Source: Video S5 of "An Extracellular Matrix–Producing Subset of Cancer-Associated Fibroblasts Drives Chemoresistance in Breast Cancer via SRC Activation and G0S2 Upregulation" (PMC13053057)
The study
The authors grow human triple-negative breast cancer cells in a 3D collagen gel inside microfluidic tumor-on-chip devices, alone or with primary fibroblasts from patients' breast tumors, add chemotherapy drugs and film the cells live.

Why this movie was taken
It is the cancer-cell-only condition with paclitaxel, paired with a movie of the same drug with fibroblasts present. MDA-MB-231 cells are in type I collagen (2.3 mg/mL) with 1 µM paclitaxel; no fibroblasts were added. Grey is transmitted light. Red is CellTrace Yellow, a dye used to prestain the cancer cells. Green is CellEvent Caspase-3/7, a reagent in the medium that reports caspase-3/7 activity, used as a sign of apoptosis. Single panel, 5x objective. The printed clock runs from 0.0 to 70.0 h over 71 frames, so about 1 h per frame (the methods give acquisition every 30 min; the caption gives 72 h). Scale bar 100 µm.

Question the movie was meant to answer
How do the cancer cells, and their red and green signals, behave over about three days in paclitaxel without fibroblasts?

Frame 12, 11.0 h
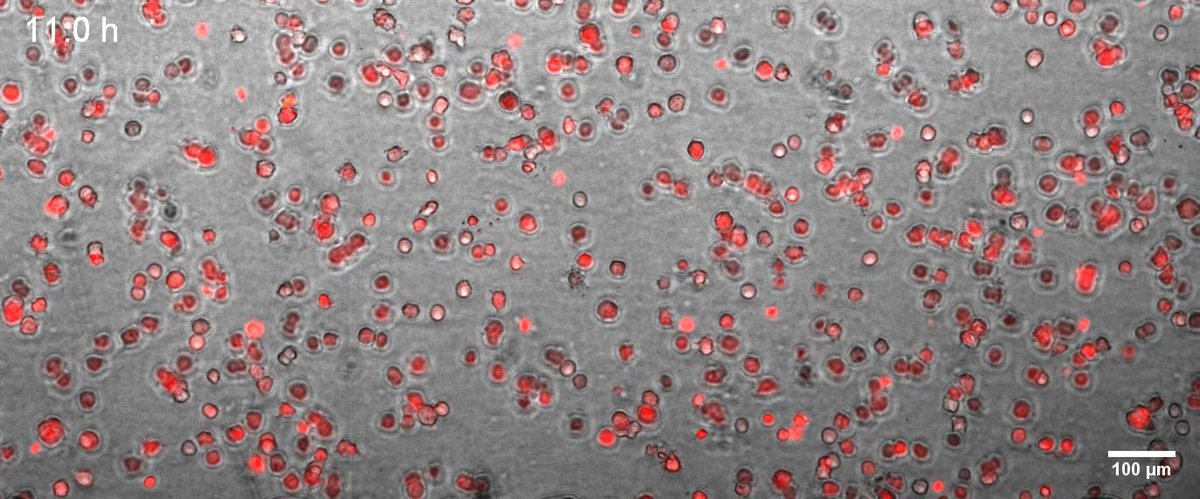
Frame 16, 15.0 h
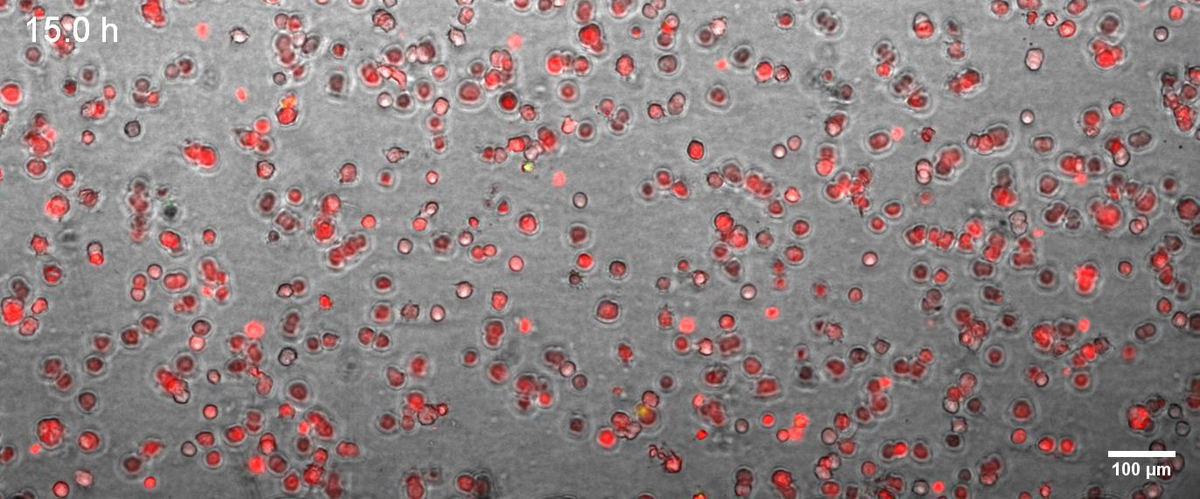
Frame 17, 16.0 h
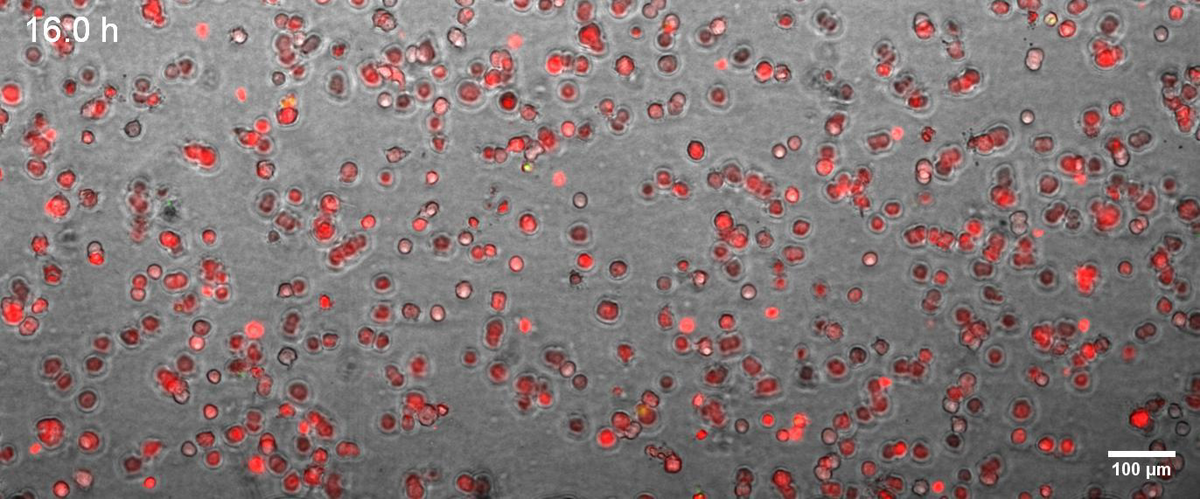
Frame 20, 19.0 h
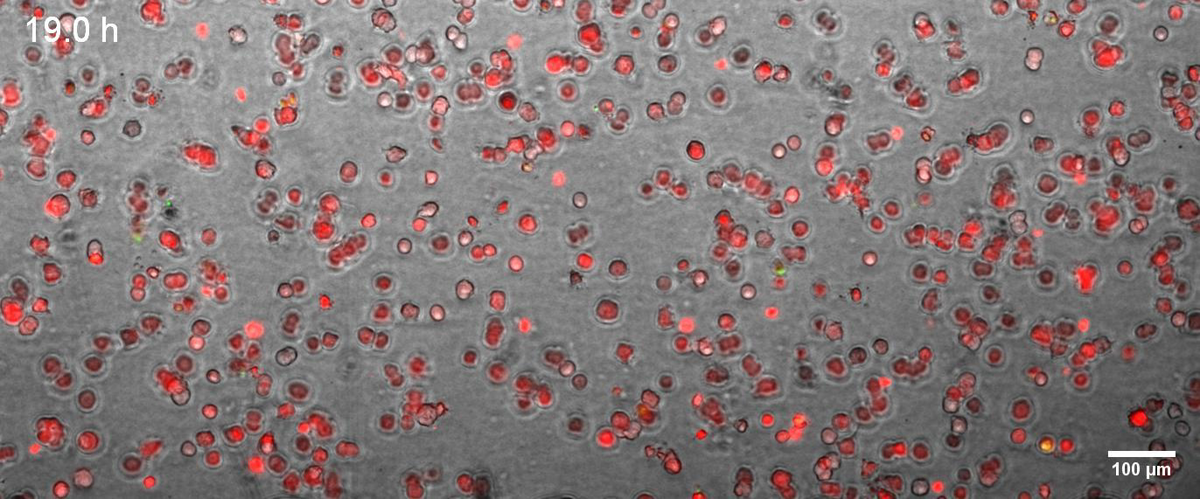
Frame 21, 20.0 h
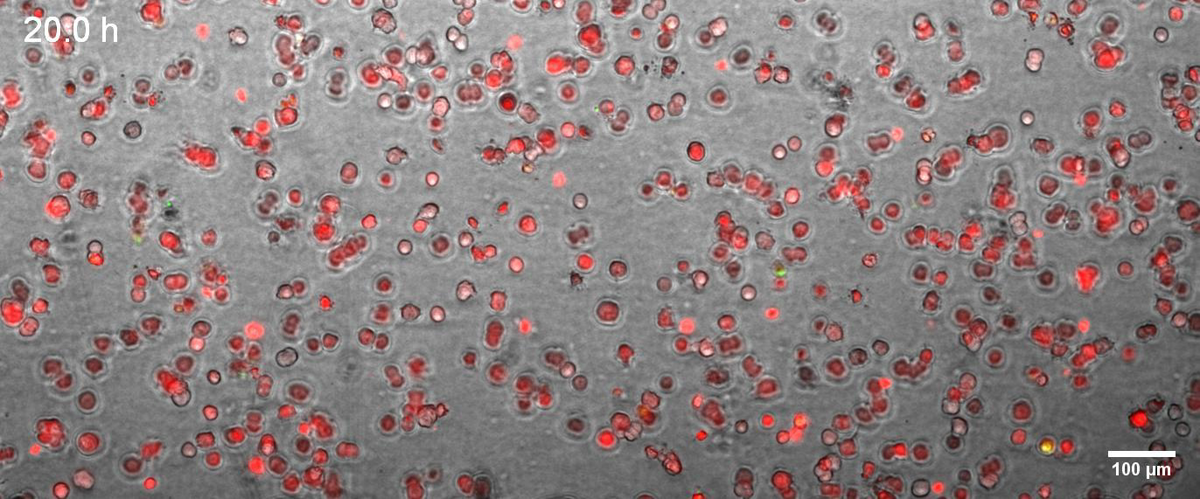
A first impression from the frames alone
Recurring three-step course: a rough phase, return to a smooth, often larger or two-lobed cell, then breakdown. Seen: several cells are spiky, banded or ragged at some time between about 8 and 28 h, then smooth and round, oval or two-lobed for roughly 10-20 h, and break down mostly at about 42-54 h, commonly gaining CellEvent. The clump member that became lobed at 16 h, read in the notes as entering execution, becomes a large smooth sphere by about 36-48 h. The small labelled cell looks shrunken at about 22-28 h yet is smooth by 30-36 h and turns positive only around 54 h. Inference: the rough phase may be blebbing during mitotic arrest and the smooth phase post-slippage interphase, so much death would be post-mitotic. Blebbing after embedding is an alternative. If right, early roughening is not a death readout.

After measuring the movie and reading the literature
Some paclitaxel-treated cancer cells smooth out before dying
In paclitaxel, about 22 of 63 scoreable breast cancer cells in collagen first had ragged edges, then became smooth, enlarged, often two-lobed and nearly still for 6-27 hours before breaking apart, so a ragged edge need not mean that a cell is about to die; why they smooth out is untested.

What could not be tested comes first: no movie has a nuclear marker, so mitotic arrest and slippage are not shown, and the untreated movie was not scored blind with the same categories.

What is seen is real. Under paclitaxel without fibroblasts, about 22 of 63 scoreable MDA-MB-231 cells are first spiky, banded or ragged, then become smooth, larger, paler and often two-lobed, stay nearly still, and break apart. The smooth phase lasts 6-27 h, median 18; breakdown centres on frame 44. Image motion falls in 20 of 22, from 0.060 to 0.020. CellEvent appears in 20 of 22, 19 of them 2-14 h after visible breakdown. Because these cells were chosen by eye, unselected tests matter, and they are weaker: across automatically found swelling steps motion falls from 0.053 to 0.035, but halves in 34% against 21% by chance. Only 36 of 100 caspase-positive cells have a measured active-to-quiet course. This is one route to death, not the rule.

Spiky edges are visible in most untreated cells shown and last to the end, yet only 3 of 151 turn caspase-positive. A rough edge therefore need not signal death. This supports the first reader's last inference and weakens the idea that roughness is a drug effect. The full course recurred in paclitaxel with fibroblasts (about 4 of 16) and partly in MDA-MB-436 with paclitaxel (about 3 of 15). It was not seen by eye in the doxorubicin or untreated cells sampled, but automatic quieting was common in doxorubicin (57 of 164), so loss of motion is not specific to paclitaxel.

For the cause I lean, at about 50%, to the reverse of the reader's labels: rough is interphase, smooth is mitotic arrest. Smoothing is abrupt and asynchronous. Untreated cells show lobed or blebbing episodes of 1-3 h (about 6 of 16), while about 12 of 63 paclitaxel cells hold two lobes for 10-22 h. Four cells leave the smooth state and become irregular again. Against this, the enlargement is large, stable lobes are untypical of arrest, swelling steps occur in 45 of 147 untreated cells, and some cells enlarge before roughening, as the reader's model needs. Interphase loss of edge movement also remains possible.

The paper shows this condition only as end stills and apoptosis and survival curves (Fig. 2C, H, I). The nearest opened work, PMC7893169, tracks death in and after mitosis under paclitaxel; what is left is the label-free timing in collagen.

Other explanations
A. First reader: rough = blebbing in mitotic arrest, smooth = post-slippage interphase. For: (88,197) and (208,235) enlarge and dim, then roughen for 12-16 h, then smooth; (501,301) has a bleb burst just before smoothing; lobes could be failed cytokinesis. Against: similar edges untreated and early onset in many cells. About 28%; may hold for a minority.
B. Drug-induced loss of edge movement plus swelling in interphase, including a general pre-death quieting. For: doxorubicin also gives active-to-quiet courses in 57 of 164 cells, though later (median start frame 41 against 18.5) and only 15 of its 77 caspase-positive cells; median motion there falls 0.113 to 0.015. Against: abrupt per-cell onset and lobing, not seen in 16 doxorubicin cells. About 17%.
C. Focus or display artefact. For: image jumps at 16->17 and 20->21. Against: spread onsets. About 3%.
D. Rough phase is reversible apoptosis. Against: 19 of 20 caspase crossings follow breakdown; only 3 of 151 untreated cells are positive despite rough edges. About 2%.

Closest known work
Nearest opened: PMC7893169 (passages): 3-day tracking of paclitaxel-treated NCI-H460 cells; rounding scored as mitotic entry, blebbing as death, death in or after mitosis. Same fates; differs in 10 nM dose, lung cells, and no smooth two-lobed stage in the passages read.
PMC3654962 (opened, passages): docetaxel with H2B and caspase sensor; in vitro death follows mitotic delay, in vivo at least 93% of apoptosis is not through it. Has the nuclear label missing here.
PMC4872764 (opened, passages): MDA-MB-231 division in 3D collagen, round and elongated modes; no drug.
PMC3006339, PMC4868679, PMC5717346 (search openings only): slippage against death, taxol death in mitosis, micronucleation.
Left as new: only the label-free rough -> smooth or lobed -> breakdown timing in collagen; not found in the searches made, which cover open papers by title and abstract.

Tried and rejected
All results that went against the reading: alignment to caspase over 100 positive cells gave only a weak dip, 0.053 at -30 h to 0.026-0.04. Active-to-quiet course in only 36 of 100 caspase-positive cells, and in 57 of 164 doxorubicin cells. Area steps in 45 of 147 untreated cells against 59 of 144 main, so swelling alone is not specific; motion there rises, 0.169->0.222, and none was followed by caspase, but only 3 untreated cells were positive at all. S6 motion drop across steps is marginal, 0.115->0.077, p=0.046, halving 31% against 22% null; S2 0.102->0.084, p=0.043, halving 17% against 17% null. Two of 22 cells do not fall in motion and two never turn green. Absolute motion thresholds are not comparable between movies because optics differ (untreated baseline 0.16, main 0.06), which limits the 5 of 151 untreated count. Red banding in (52,273) as a chromosome plate: resolution too low. Scale-bar widths by threshold were unreliable in other movies; sizes not compared across movies.

